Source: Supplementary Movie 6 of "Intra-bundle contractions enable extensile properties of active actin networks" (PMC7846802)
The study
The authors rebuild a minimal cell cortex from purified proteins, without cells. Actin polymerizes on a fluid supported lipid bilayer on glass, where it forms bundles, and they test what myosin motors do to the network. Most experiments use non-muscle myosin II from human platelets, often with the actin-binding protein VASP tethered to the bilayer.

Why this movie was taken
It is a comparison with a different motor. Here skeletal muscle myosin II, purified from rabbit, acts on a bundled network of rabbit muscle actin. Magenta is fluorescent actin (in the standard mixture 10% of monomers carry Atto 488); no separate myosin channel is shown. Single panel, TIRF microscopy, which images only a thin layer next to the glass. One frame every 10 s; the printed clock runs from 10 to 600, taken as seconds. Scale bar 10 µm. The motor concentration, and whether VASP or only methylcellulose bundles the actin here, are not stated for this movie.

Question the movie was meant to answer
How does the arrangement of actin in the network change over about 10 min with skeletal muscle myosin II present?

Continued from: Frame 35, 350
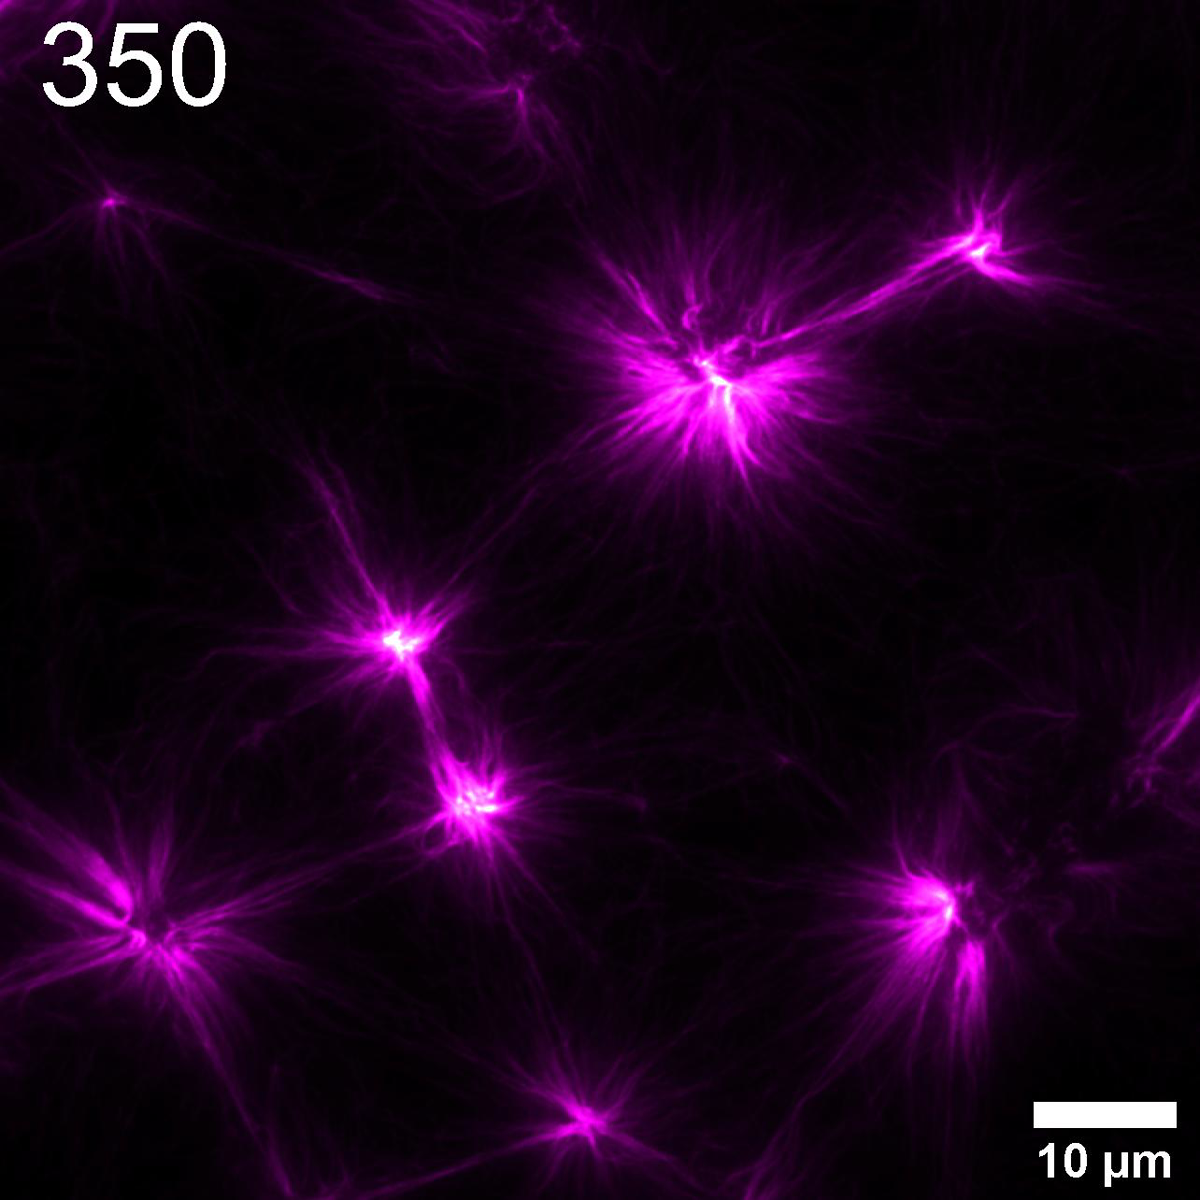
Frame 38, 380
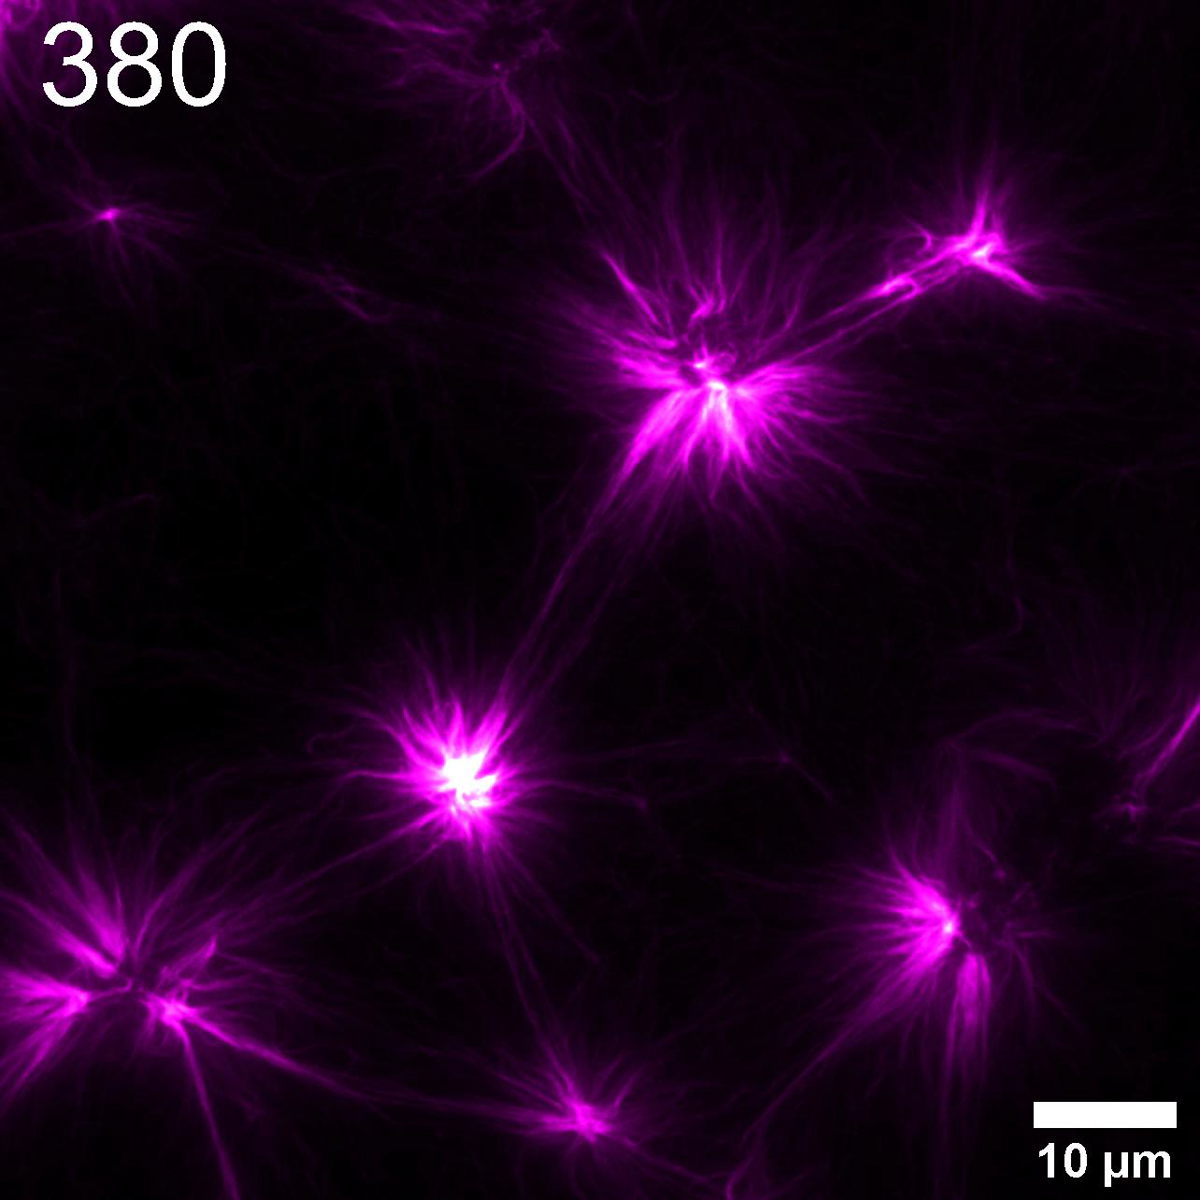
The motors complete one compact fusion and begin another that stays open, depending on how the tension is balanced. The left-center pair, about 12 µm apart, closes to roughly 10 µm, then 4 µm, and is one bright, compact, spiky aster by clock 380. The upper aster does most of the traveling, and its speed rises from about 0.3 to 0.5 µm/s, again consistent with more motor engagement as arms overlap. The hub's arms then align into a stronger link with the product.

The lower-left aster, itself still an open set of fans from its last merger, is joined by another cluster drawn in from the left between 370 and 380. The fans face each other around a shared center without compacting. The branch point of its lower bundle travels up to its core, leaving a straight link to the bottom aster. Bundles probably zipper together or slide there, and these competing pulls may keep the center open.

The hub's link to the upper-right aster splits, with a bright clump on one strand, suggesting partial rupture and recoil. The upper-left link also frays into wisps.

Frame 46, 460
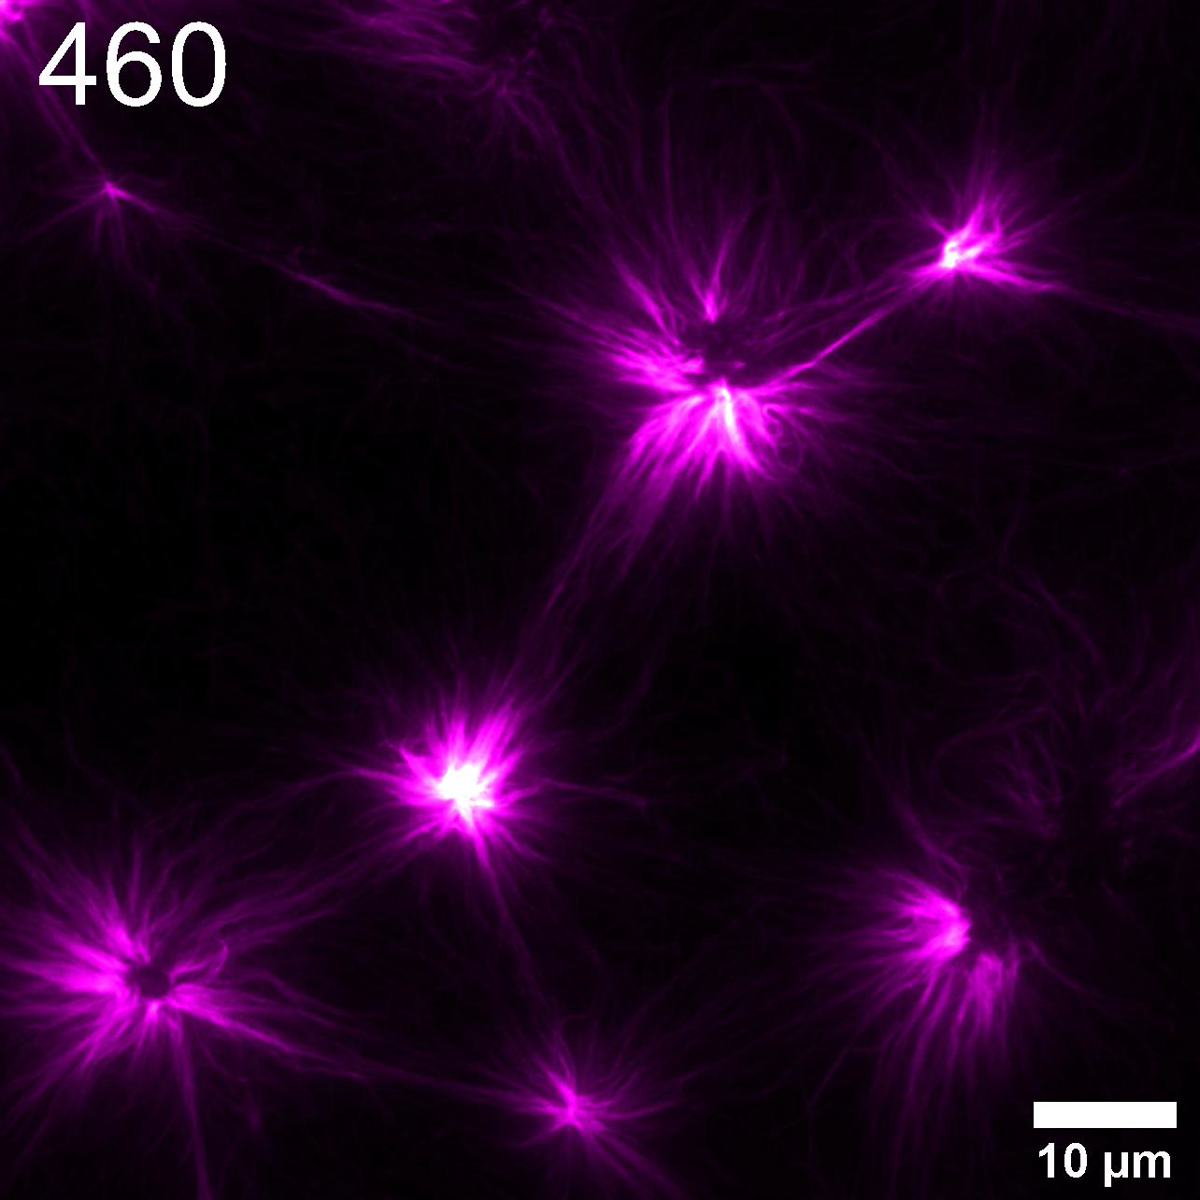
The motors now mostly reshape individual asters rather than bring large ones together, and coarsening slows. The hub and the bright left-center aster stay about 32 µm apart, although the bundles between them do not thin out: after a slight dip their actin signal rises by about a fifth, spread over a broader set of parallel strands. A link can therefore gain actin without shortening, perhaps because pulls from other sides balance it or because many of its filaments have the wrong polarity to be reeled in.

The lower-left fans close by about clock 410–420 into one radial aster around a dark center about 3 µm wide. The hub's center also darkens, on the side of its lost links to the top aster, while its arms persist. Unlabelled myosin may crowd actin out there, or the core may be lost or lifted out of the TIRF layer.

The clump on the hub's upper-right link is drawn into that aster, which compacts as a single thin strand straightens. At the lower right, a brief bridge to the disrupted neighbor at 390 is gone by 400, when a straight bundle instead spans from this aster to the hub; that bundle fades and slackens by about 440. The upper-left link, previously frayed, straightens again as bundles probably realign.

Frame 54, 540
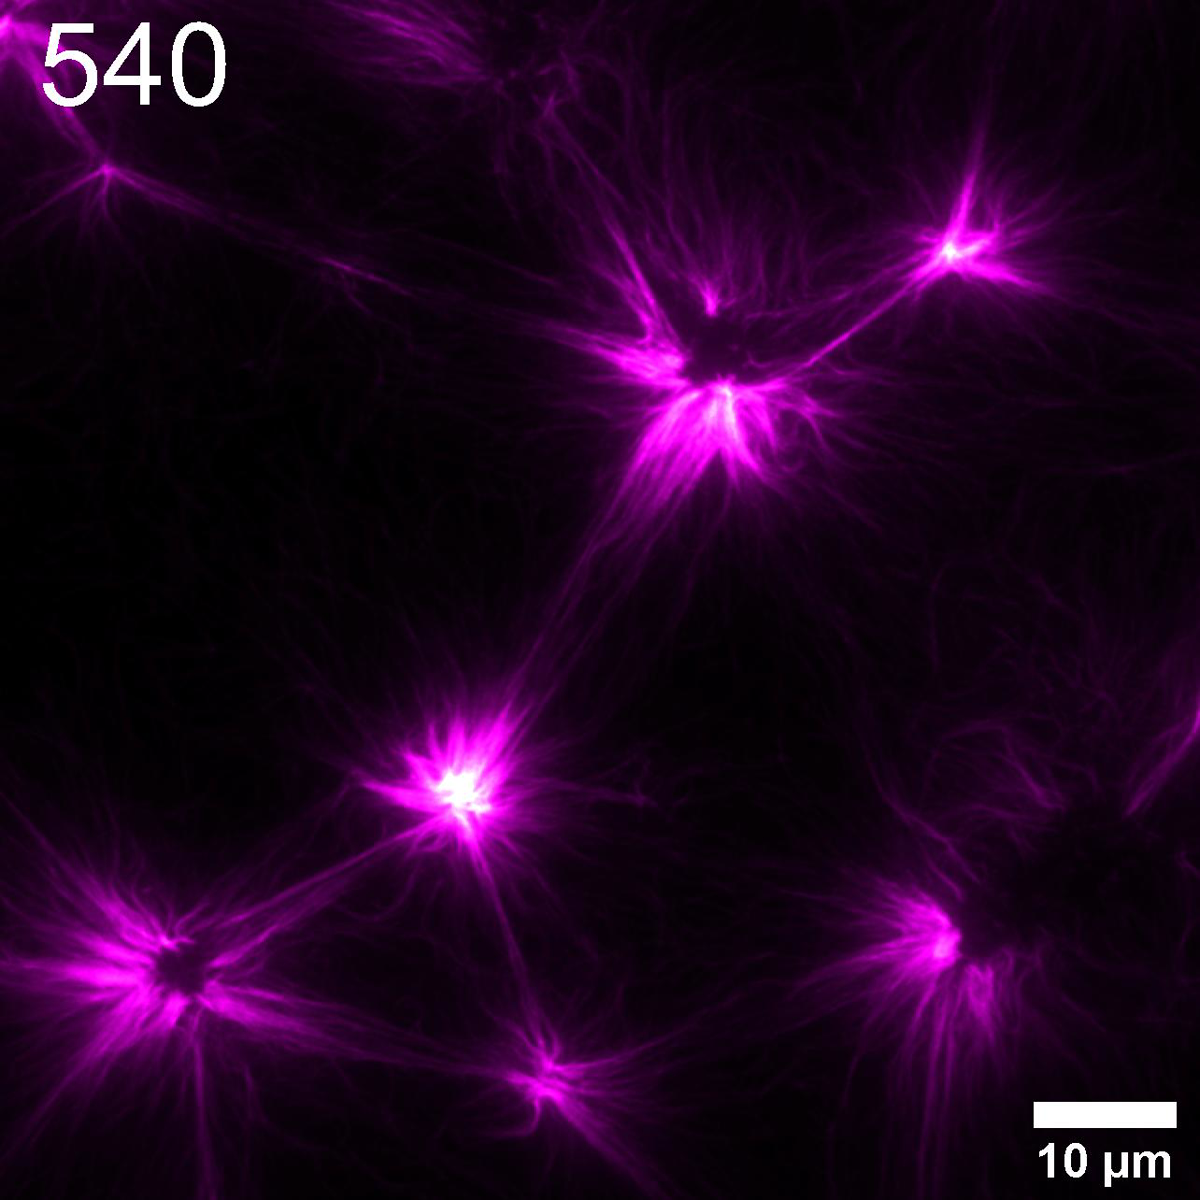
The motors now re-tension the links between the large asters, but the asters themselves creep rather than jump. At the lower left, loose, wavy arms align from about clock 500 and become a straight link to the bright left-center aster by 540. The lower-left aster is drawn only 2–3 µm along it, and the bottom aster moves a little over 2 µm inward as its link to the left-center aster brightens. At roughly 0.03 µm/s, these movements are far slower than the earlier fusions. Large asters pulled from several sides probably resist displacement, and motor depletion could add to this. Falling ATP is a less simple explanation: in other membrane-bound networks, contraction into asters was attributed to ATP dropping below about 10 µM (PMC7175421), so ATP would have to be nearly gone to stop it.

The hub–left-center link keeps a steady actin signal in parallel strands, and the gap stays about 32 µm. The hub also gains a straight bundle toward the top aster's remains, and its upper-left link becomes continuous.

The dark centers of the hub and lower-left aster persist and widen while actin stays bright around their rims. That fits either actin exclusion or outward pull on the rim, and unlabelled myosin cannot decide between them.

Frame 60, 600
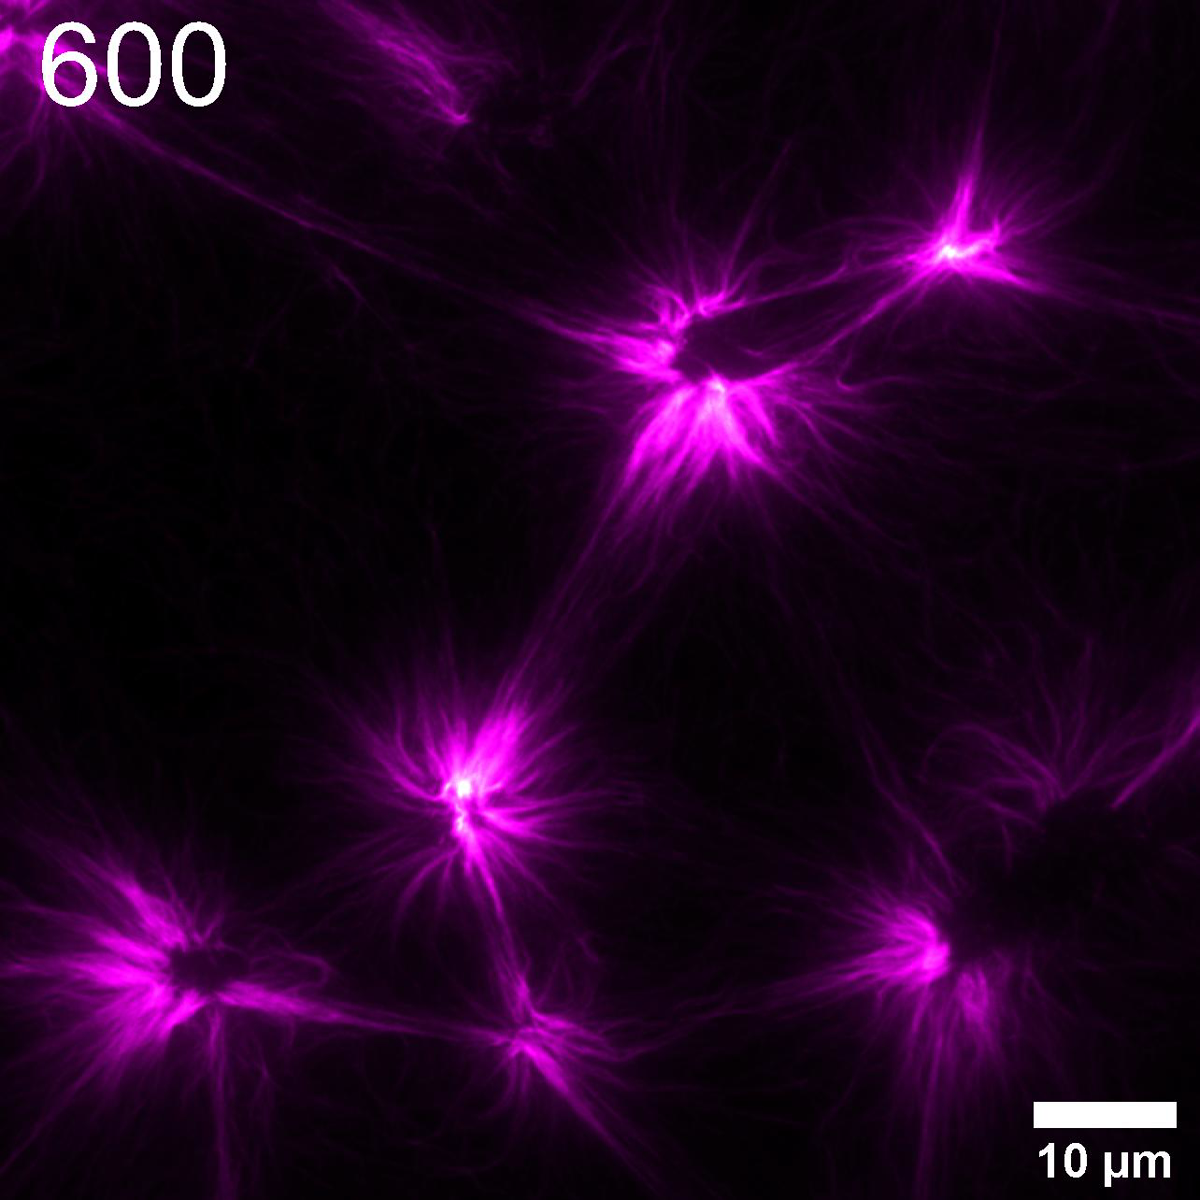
The motors are still loading links to failure, so the network ends as a few large asters rather than one clump. The lower-left aster's link to the bright left-center aster thickens until clock 560, thins at 570 and is gone by 580, leaving a curled bundle by the lower-left aster. This looks like rupture and recoil. The load then appears to shift: the link from the left-center aster to the bottom aster nearly doubles in brightness and the bottom aster moves about 3 µm inward, mostly toward it, while its links to the lower-left and lower-right asters also straighten. Freed from the sideways pull, the left-center core stretches along its remaining links toward the hub and bottom aster, then splits into dimmer spots with spread arms.

The hub's bundle toward the top aster's remains curls at 560 and is lost by 580. The upper-left focus is drawn into an aster at the edge of the field by about 570, yet the hub stays linked there. Recoil alone needs only stored tension, but a link that thickens and a focus that is drawn in suggest motors are still working, so exhausted ATP or motors is unlikely to be the main cause of the slowdown. The lower-left dark center stays open after its link breaks, so tension in that link alone was not holding it.

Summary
Skeletal muscle myosin II, unlabelled here, probably forms bipolar filaments that grip bundles from neighbouring asters and slide them together, with little resistance from the fluid bilayer. At clock 10, actin is already partly gathered into about 20 small foci among faint curved bundles. Until about 110, fusions are offset by new foci condensing; by 170 the number has fallen and straight bundles, probably tensed, link the survivors. From 180 to 380, fusions are fewer but larger and often sudden: gaps of 9–13 µm nearly close within 10 s. A dominant hub forms by 280. Overloaded links also fail, dismantling the top aster by 280 and separating the lower-right aster from its neighbour by about 330. After 390, large asters mostly creep while links thicken, straighten and sometimes break, as at 570–580. By 600, about half a dozen large asters remain, several joined by bundles and two with dark, actin-poor centers. Actin signal rises through much of the movie and levels off late, so polymerization or recruitment into the TIRF layer probably feeds the asters.

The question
The actin changes from many small foci and loose bundles (clock 10) into linked asters (170), then a few large asters tens of micrometers apart (350, 460, 600). Coarsening is strongest before about 380, then slows without reaching a single clump, and most asters keep radial arms. The movie answers clearly how the arrangement changes, but only partly why. Directed approach along links, and straightening, rupture and curling of bundles fit motor-generated tension. However, there is no matched motor-free control, myosin and polarity are unseen, and collection had begun before recording. Companion movies help: a VASP-bundled network without myosin thickens in place without forming asters, and with non-muscle myosin II over the same 10 min clusters brighten but hardly move, whereas here asters travel many micrometers. Yet in another companion movie, non-muscle myosin II slowly draws a preformed network into large star-like nodes, so motility and speed set this motor apart more than star shape, and conditions may not match.

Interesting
First, the hub and lower-left aster develop dark centers, about 6 and 4 µm wide by 600. Myosin may crowd actin out, tension may pull the rim outward, or the core may lift out of the TIRF layer. In a similar membrane-bound network, myosin filaments flowed into cluster cores and disappeared from view there, perhaps detaching or stacking above the membrane (PMC7175421). The opening is clear; its cause is not. Labelled myosin with confocal z-stacks would separate these.

Second, some pairs accelerate as they close, such as the left-center pair before 380 (about 0.3 to 0.5 µm/s). Growing arm overlap may engage more motors, though sudden release of opposing links is possible. I am moderately confident of the acceleration, given 10 s sampling. Faster imaging, motor titration and laser cutting of other links would test it.

Third, coarsening stalls while links still thicken and foci are drawn in, so motors probably remain active. Low ATP need not stop them: on another membrane-bound network, rabbit muscle myosin filaments rearranged actin only at about 0.1–1 µM ATP (PMC3545444). Balanced pulls and weak links probably limit fusion; I am moderately sure. The hub–left-center link even gains actin without shortening. Cutting one link should make an aster move toward its remaining partners, and varying crosslinker should shift the balance between fusion and rupture.

